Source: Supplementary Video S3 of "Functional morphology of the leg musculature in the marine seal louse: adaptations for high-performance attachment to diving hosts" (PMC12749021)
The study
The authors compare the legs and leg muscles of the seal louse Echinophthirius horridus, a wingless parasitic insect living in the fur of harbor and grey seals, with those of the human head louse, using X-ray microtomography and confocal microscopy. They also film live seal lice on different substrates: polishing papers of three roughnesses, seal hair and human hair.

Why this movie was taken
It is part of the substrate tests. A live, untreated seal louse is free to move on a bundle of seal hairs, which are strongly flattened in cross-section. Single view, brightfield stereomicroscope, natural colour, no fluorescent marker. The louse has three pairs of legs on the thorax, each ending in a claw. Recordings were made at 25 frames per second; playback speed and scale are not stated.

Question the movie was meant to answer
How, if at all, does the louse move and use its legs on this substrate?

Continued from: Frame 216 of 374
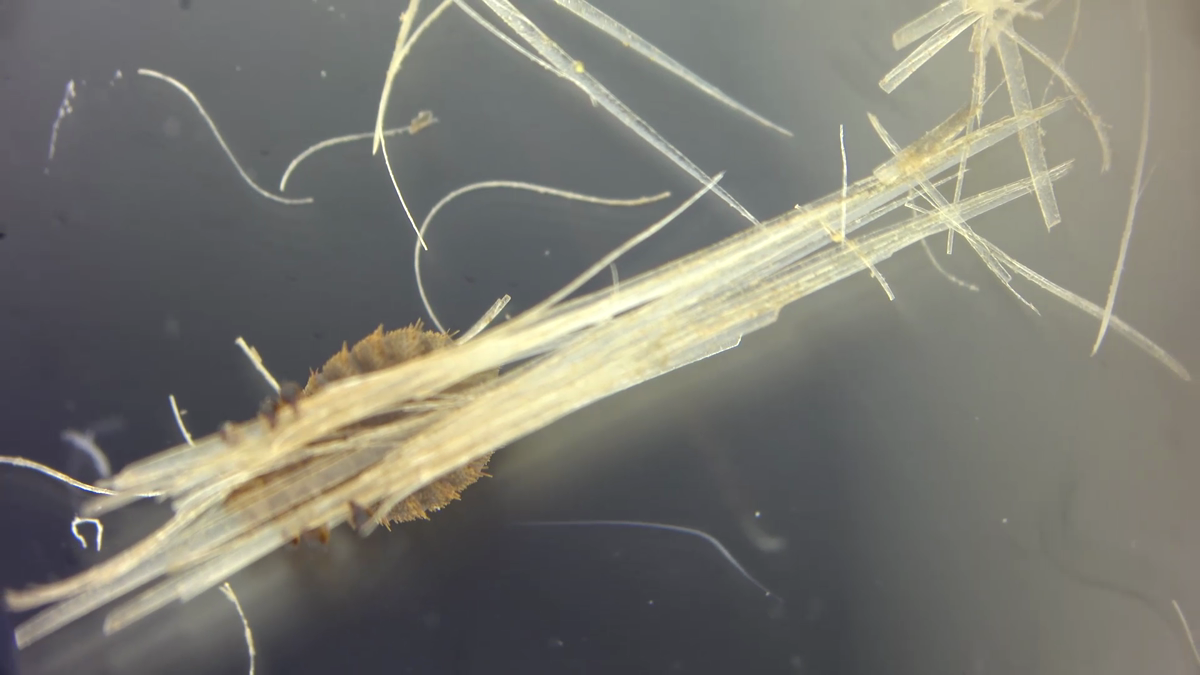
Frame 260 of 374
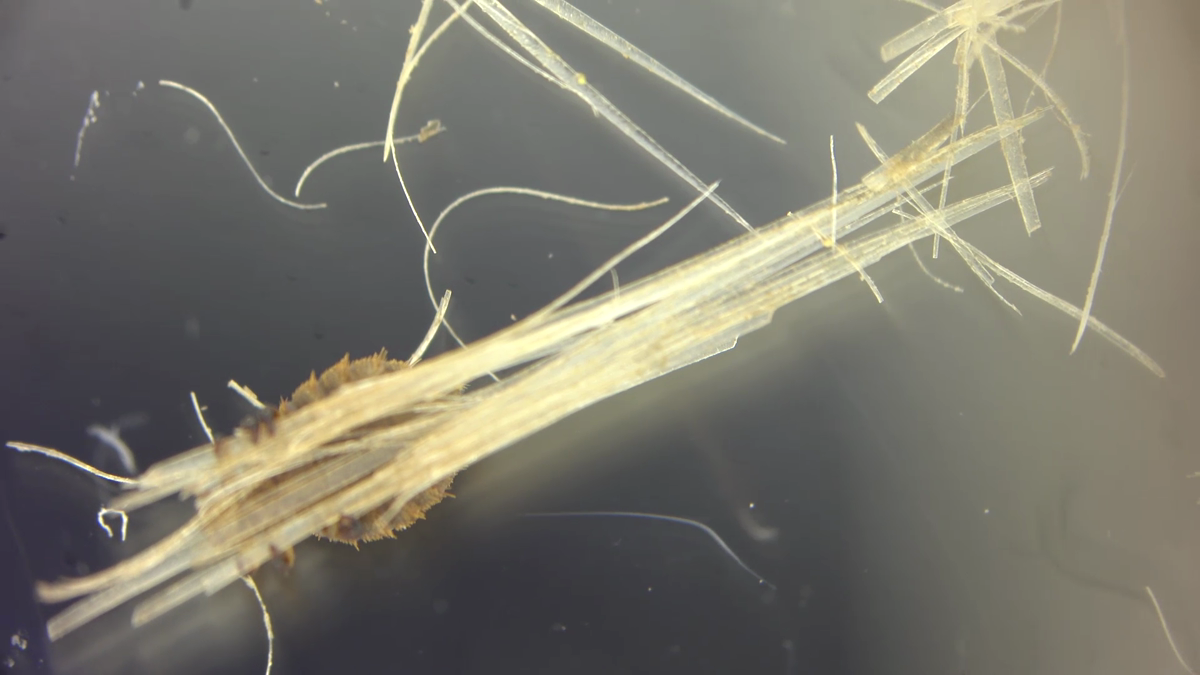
The louse runs through another whole stepping cycle, and this time the far legs can be followed too. While the three legs of the visible flank hold, the far trailing leg swings up behind its neighbours. The near midleg then closes up behind the foreleg, the hindleg follows, and the foreleg reaches ahead. The foremost far leg swings with the near hindleg, and the far leg behind it, probably the midleg, swings with the near foreleg, leaving the trailing one in place.

The two hindlegs therefore swing well apart in time, about 19 frames, while a foreleg and the opposite midleg again step together. Staggering the hind clamps probably keeps a rear anchor closed throughout. The rhythm has recovered, with near midleg and hindleg steps about 31 to 36 frames after their last ones.

The trunk again moves headward. Loose hairs beside the hindleg and behind the abdomen shift forward with it, probably pushed by the body or caught on claws or spines.

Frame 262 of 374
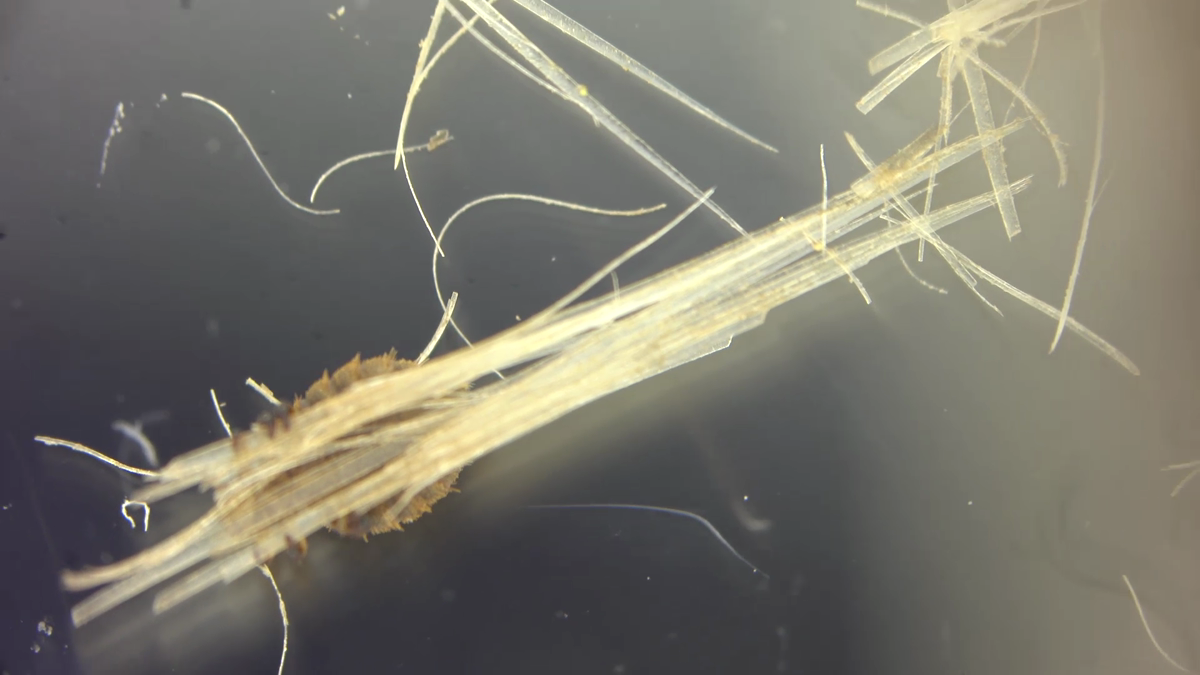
The louse is freeing its far trailing leg, probably the hindleg, while its other visible claws hold. At the start this leg is a distinct dark tip beside the abdomen, beyond the bundle's opposite edge. It edges forward, and within two frames (about 0.08 s if playback is real time) the tip is gone from that spot, probably hidden behind the strand in early swing. Its landing is not yet visible.

The two leading far tips and all three claws of the near flank keep their places against the hair, allowing for the drift and zoom of the view, and the trunk barely advances. Five legs are therefore probably sharing the load.

The release follows soon after the two leading far legs advanced and the near foreleg reached ahead. That fits the previous cycle, when the far trailing leg swung while the near flank held, so the two sides probably keep a repeatable phase. If so, the near midleg should step next.

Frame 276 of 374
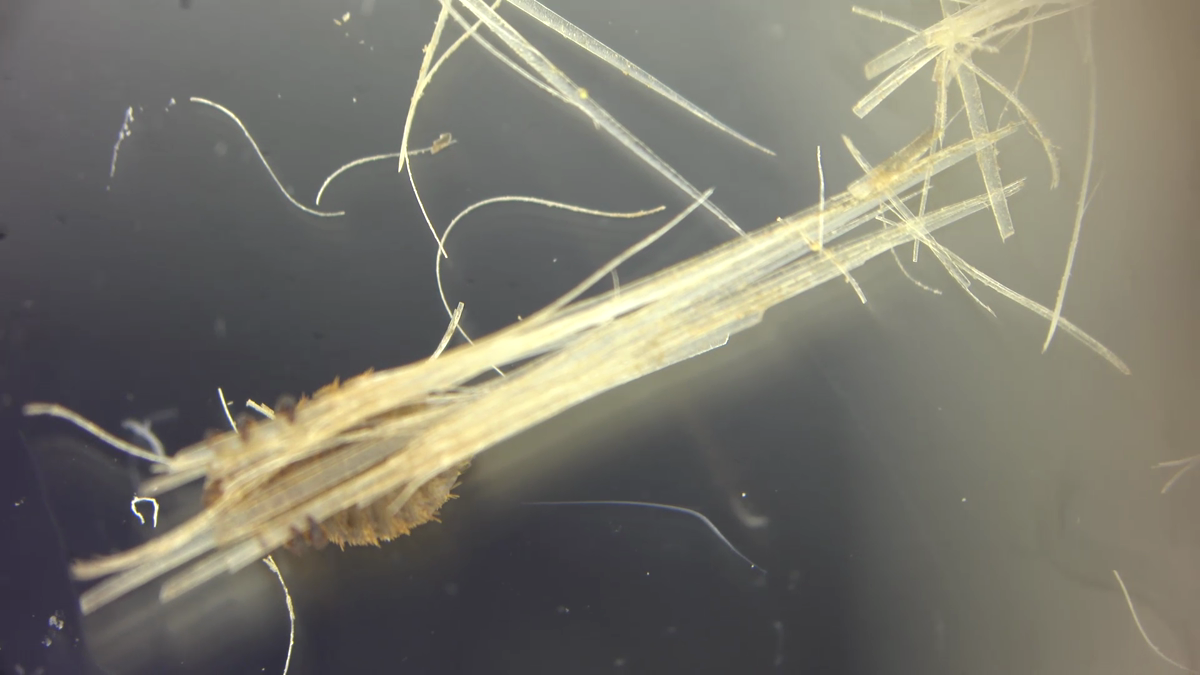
The louse is landing its far trailing leg and then hauling its trunk, as the repeating phase between the two sides predicted. The missing tip reappears within about five frames (some 0.2 s if playback is real time) close behind the far leg ahead of it, while the foremost far claw holds farther along the strand. About three frames later the near midleg lets go and closes up to the foreleg, opening a clear gap from the hindleg, so one clamp is again secured before the opposite one opens.

The near foreleg then reaches ahead in the last few frames, although the hindleg has not yet stepped and still trails far behind. Midleg and foreleg have thus swung in direct succession, which breaks the fore-mid-hind order of the preceding cycles.

The trunk speeds up through the interval and moves fastest at the end, by roughly a fifth of the abdomen's length in all, as the planted far legs and the near hindleg probably pull together. The abdomen also slips lower behind the upper strand, showing less on the near side and more on the far side. A loose hair ahead of the louse swings, probably jostled through the bundle, so its footing is compliant.

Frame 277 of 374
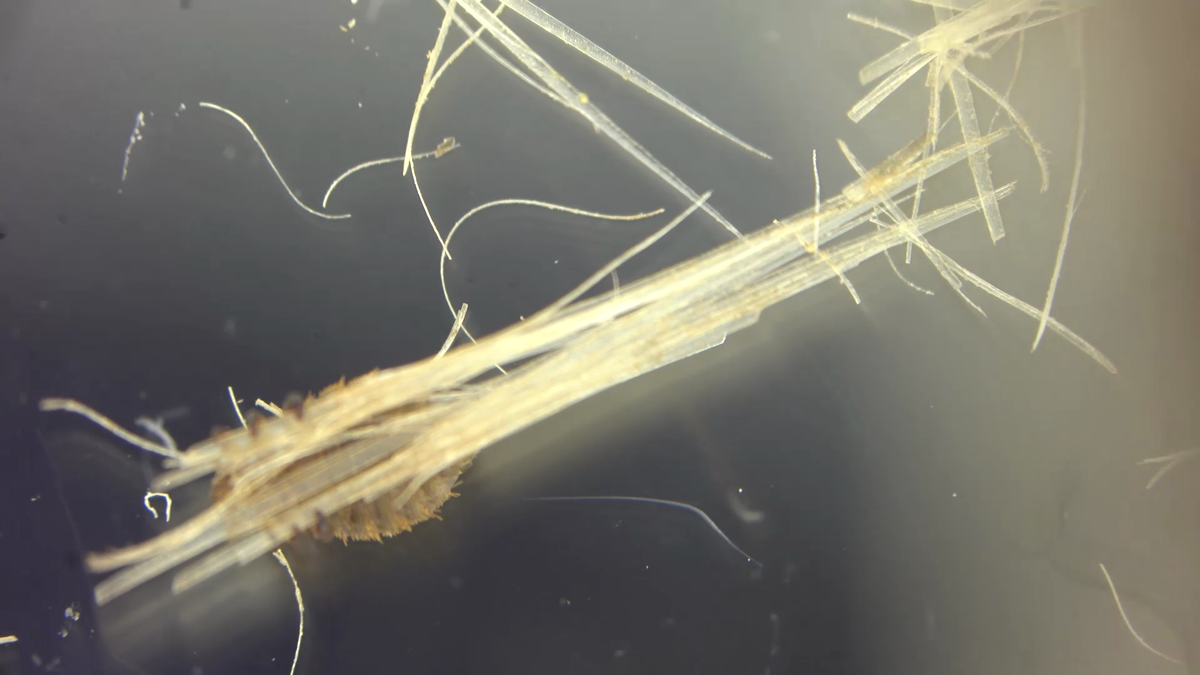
The louse is holding its stance across this single frame (0.04 s if playback is real time), with all three near-side claws staying put on the strand. Fore-, mid- and hindleg tips keep their spacing and their places beside the short neighbouring hairs, and neither head nor abdomen advances beyond the drift and zoom of the view. Any flexor effort therefore goes into grip, or into pulling too slow to show here.

On the far side, the leading and trailing tips also stay in place. The tip between them is less settled: it seems to sit slightly farther from the trailing one, with a blurred dark shape beneath it, away from the hair. This could be the far midleg starting to release, but the shift is near the limit of what can be resolved. If real, it would follow the bunching of the far legs, with five other legs probably keeping the body attached.

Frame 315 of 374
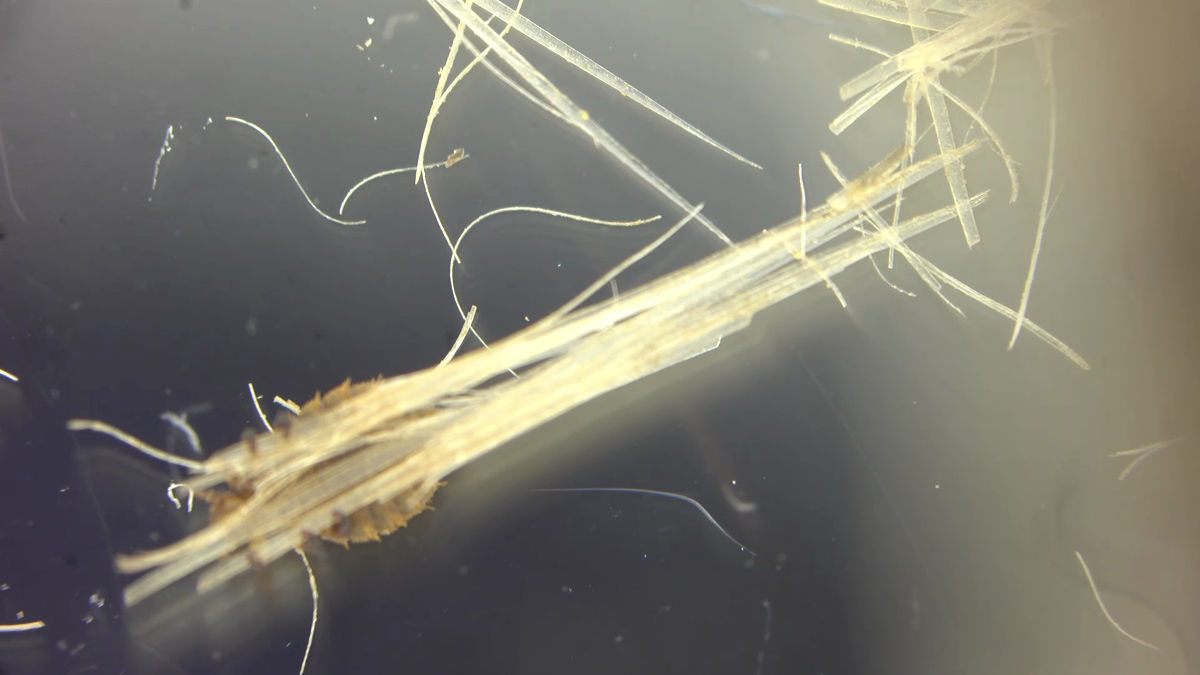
The louse renews its far-side holds in mid-then-fore order while its near flank also steps from back to front. The middle far leg, probably the midleg, finishes the release that had just begun and settles within about four frames beside a loose curved hair. Only then does the far foreleg leave the strand. It swings wide of the bundle as a blurred, downward-pointing shape for more than ten frames, until its dark tip reaches the edge well ahead of the other far tips. This swing is slower than earlier ones, perhaps because the leg had to search for an edge.

On the near flank the hindleg steps up to the midleg, the midleg moves ahead about 14 frames later, and the foreleg lifts about 10 frames after that. The order is now hind, mid, fore, as in the louse's first steps. The foreleg creeps along the strand edge and then disappears from it, while a dark limb shows beside the head in the gap between the strands. The foreleg has probably reached through the gap for a hold under the upper strand, close to where the bundle ends.

The trunk advances while the far foreleg is still reaching, slows once that leg lands, and moves again at the end as the head pushes out of the gap. The other planted legs were therefore probably towing during the reach.

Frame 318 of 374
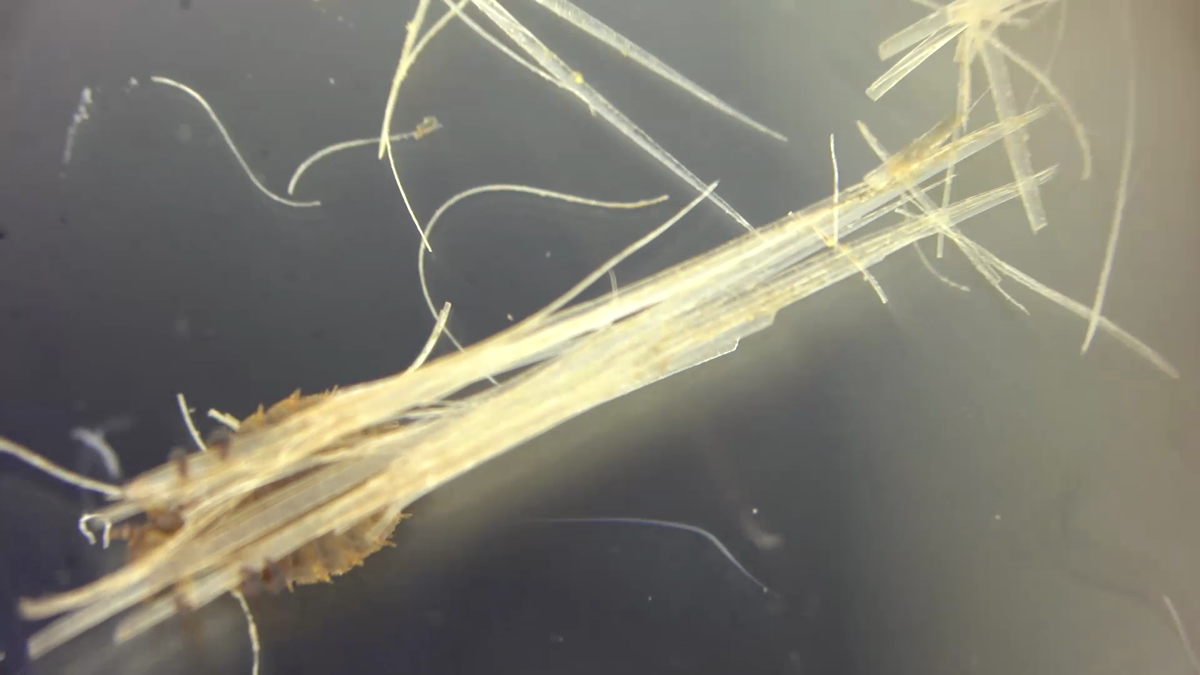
The louse is bringing up its far-side hindleg after the two legs ahead of it have taken new holds. On this flank the midleg, the foreleg and now the hindleg have swung in turn, so the far side, like the near one, currently steps in back-to-front order. Within this interval the trailing claw moves forward along the strand, closing roughly a third or more of the gap to its neighbour once the zoom-in is allowed for. It also draws away from the front edge of the abdomen, so the leg is swinging rather than being carried by the trunk.

The middle far claw stays by the loose curved hair, the leading one holds ahead of it, and the two near-side claws still on the strand edge, the midleg and hindleg, keep their spacing. No clear trunk advance shows, and the zoom hides small shifts. The planted legs are probably holding the body while the hind clamp loosens enough to slide along the edge, though claw opening is not resolved. As in earlier far hindleg swings, the near flank's mid and hind clamps stay closed.

Beside the head, banded antennae and a rounded leg segment come into view in the gap, probably the near foreleg. Whether the far hindleg's step is complete is not yet clear.

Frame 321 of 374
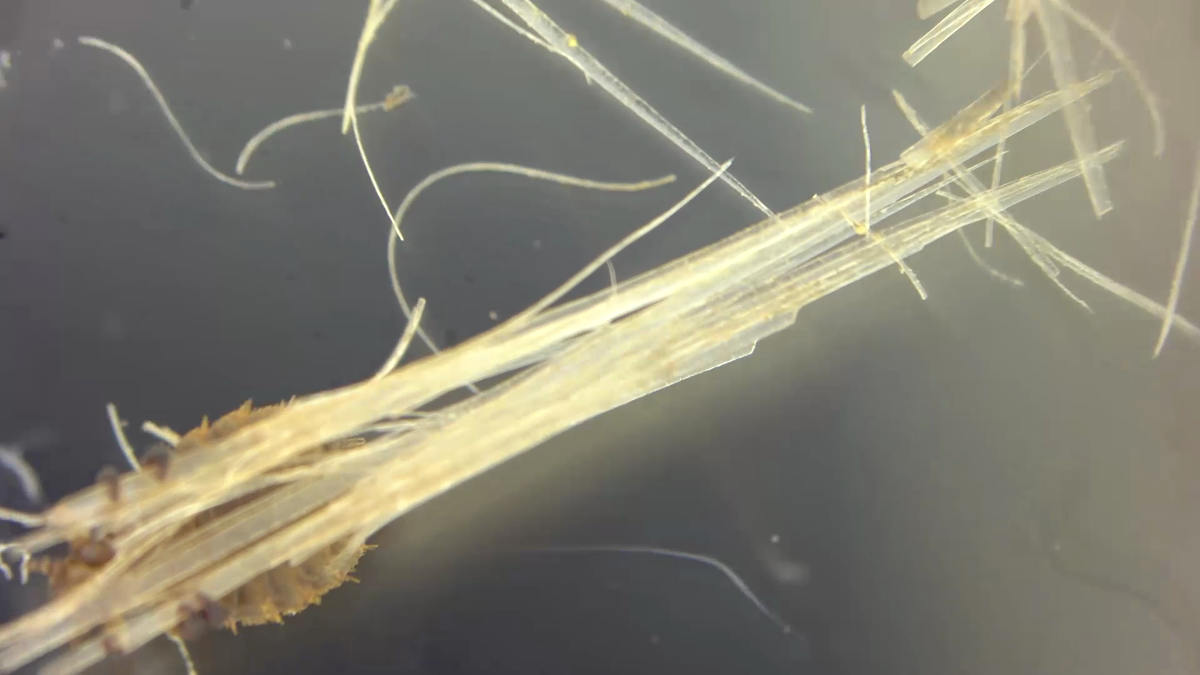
The louse is finishing, or nearly finishing, the far hindleg step. The trailing claw closes the rest of the way toward the far midleg, until the two tips nearly merge into one dark cluster on the strand edge. Once the zoom-in is allowed for, the midleg claw stays beside the loose curved hair and the leading claw keeps its lead, so the hindleg is the one moving. Over about six frames since its release (some 0.24 s if playback is real time), this swing is no faster than earlier ones, which suggests a claw slid along the edge rather than lifted high.

The near-side claws keep their spacing beside the short hairs, and neither head nor abdomen measurably advances. The planted legs are therefore probably still holding while the rear clamp is reset. The clustered far midleg and hindleg resemble the bunching that preceded earlier hauls, so towing may follow. Whether the hindleg claw has closed on the hair is not resolved.

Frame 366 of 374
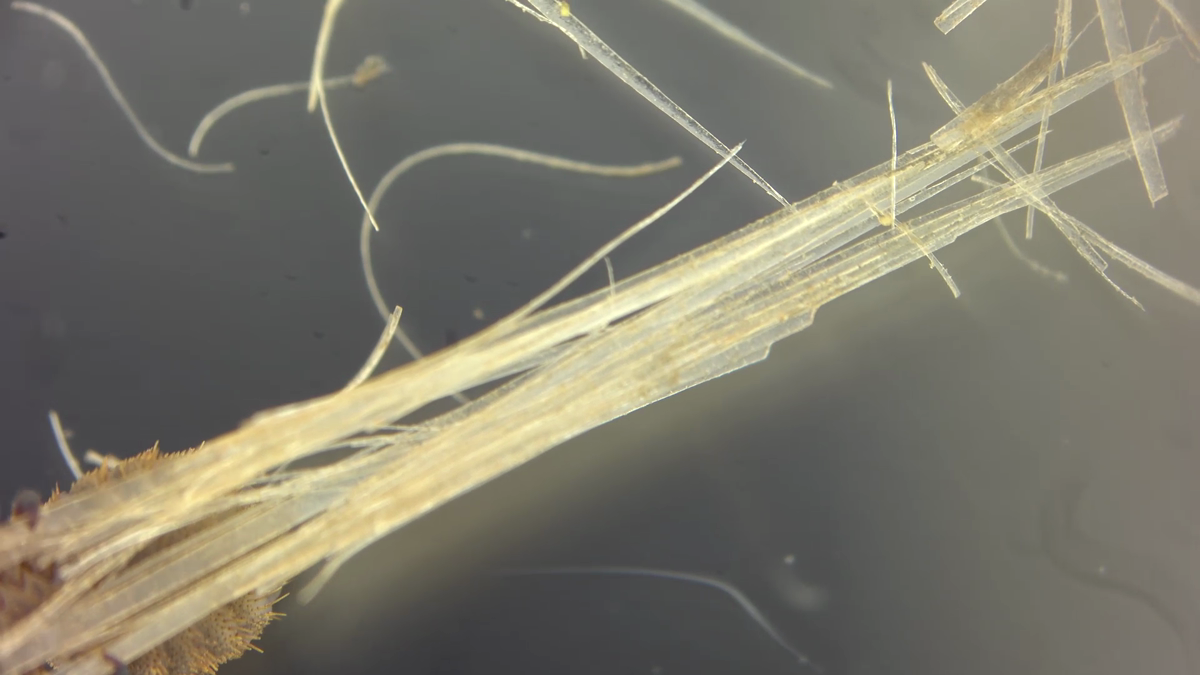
The louse follows the far-side regrouping with a haul, and its legs go on stepping from back to front on both flanks. The far midleg moves ahead as soon as the hindleg has closed up behind it. The near hindleg then swings up beside the near midleg, and about six frames later the midleg moves ahead, followed at once by another far hindleg step. The near hindleg then holds beside a short stub until it steps again, about 28 frames after its last step (some 1.1 s if playback is real time), quicker than its previous intervals.

The abdomen advances by about a third of its length, in bouts and without obvious contraction waves, which again supports towing by the legs. It sinks behind the upper strand just as the near midleg and far hindleg change hold, then bulges out on the near flank again when the near hindleg steps, probably because pull shifts between the two sides.

In the last ten or so frames the far hindleg claw is clearly hooked over the strand edge, and the strands around the abdomen are drawn steadily toward the far side, so the clamp is probably carrying load and bending the hair. A loose hair appears behind the abdomen as it passes. The head and forelegs are leaving view, so the foreleg's part in this cycle cannot be checked.

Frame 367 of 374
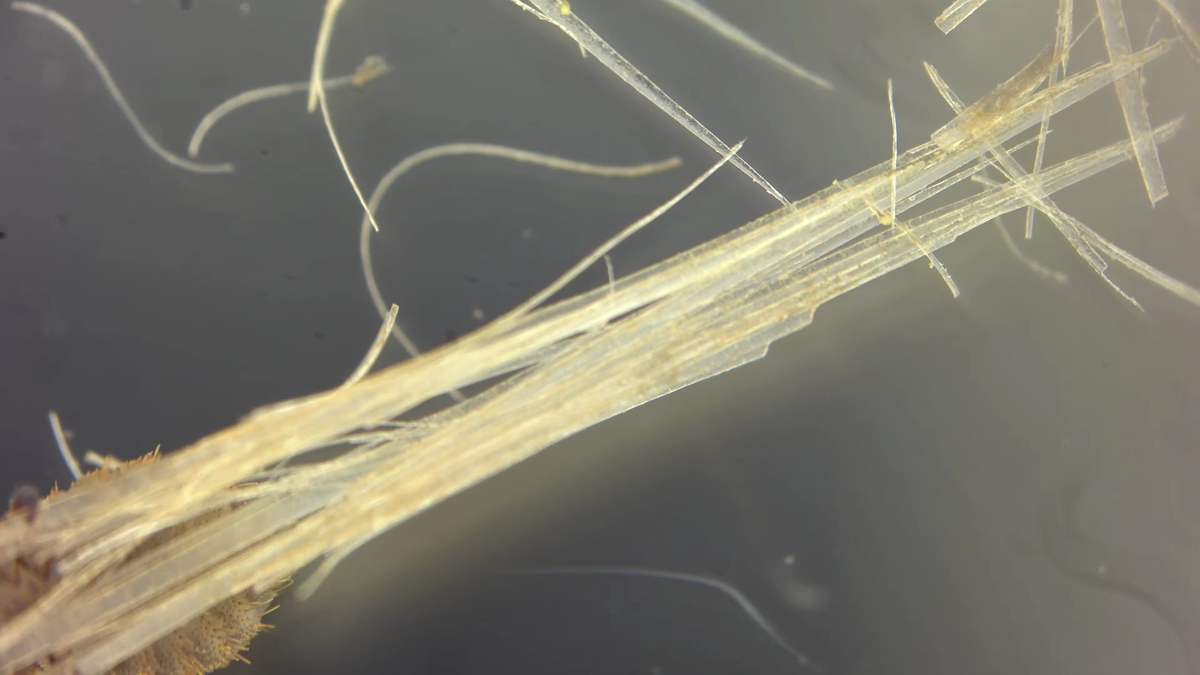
The louse opens its far hindleg clamp, and the loaded hair springs back. In the previous frame this curved, dark claw lay across the face of the strand at the bundle's far edge; now it is gone from that spot. It had been in front of the hair, so the strand itself is unlikely to be hiding it.

Within the same frame (0.04 s if playback is real time) the strands around the abdomen, and the loose hair on the far side, jump toward the near flank and slightly headward, while separate hairs lying around the bundle hardly move. The jump undoes part of the slow displacement toward the far side that built up over the preceding frames. The claw had therefore probably been pulling the strands sideways under tension, and its release let them recoil elastically. Muscle force and claw opening are inferred.

The rearmost exposed edge of the near abdomen drops behind the upper strand, mostly because the recoiling strand moves across it. The near-side hindleg stays in place and probably holds, so a rear anchor on the other flank remained while this one opened.

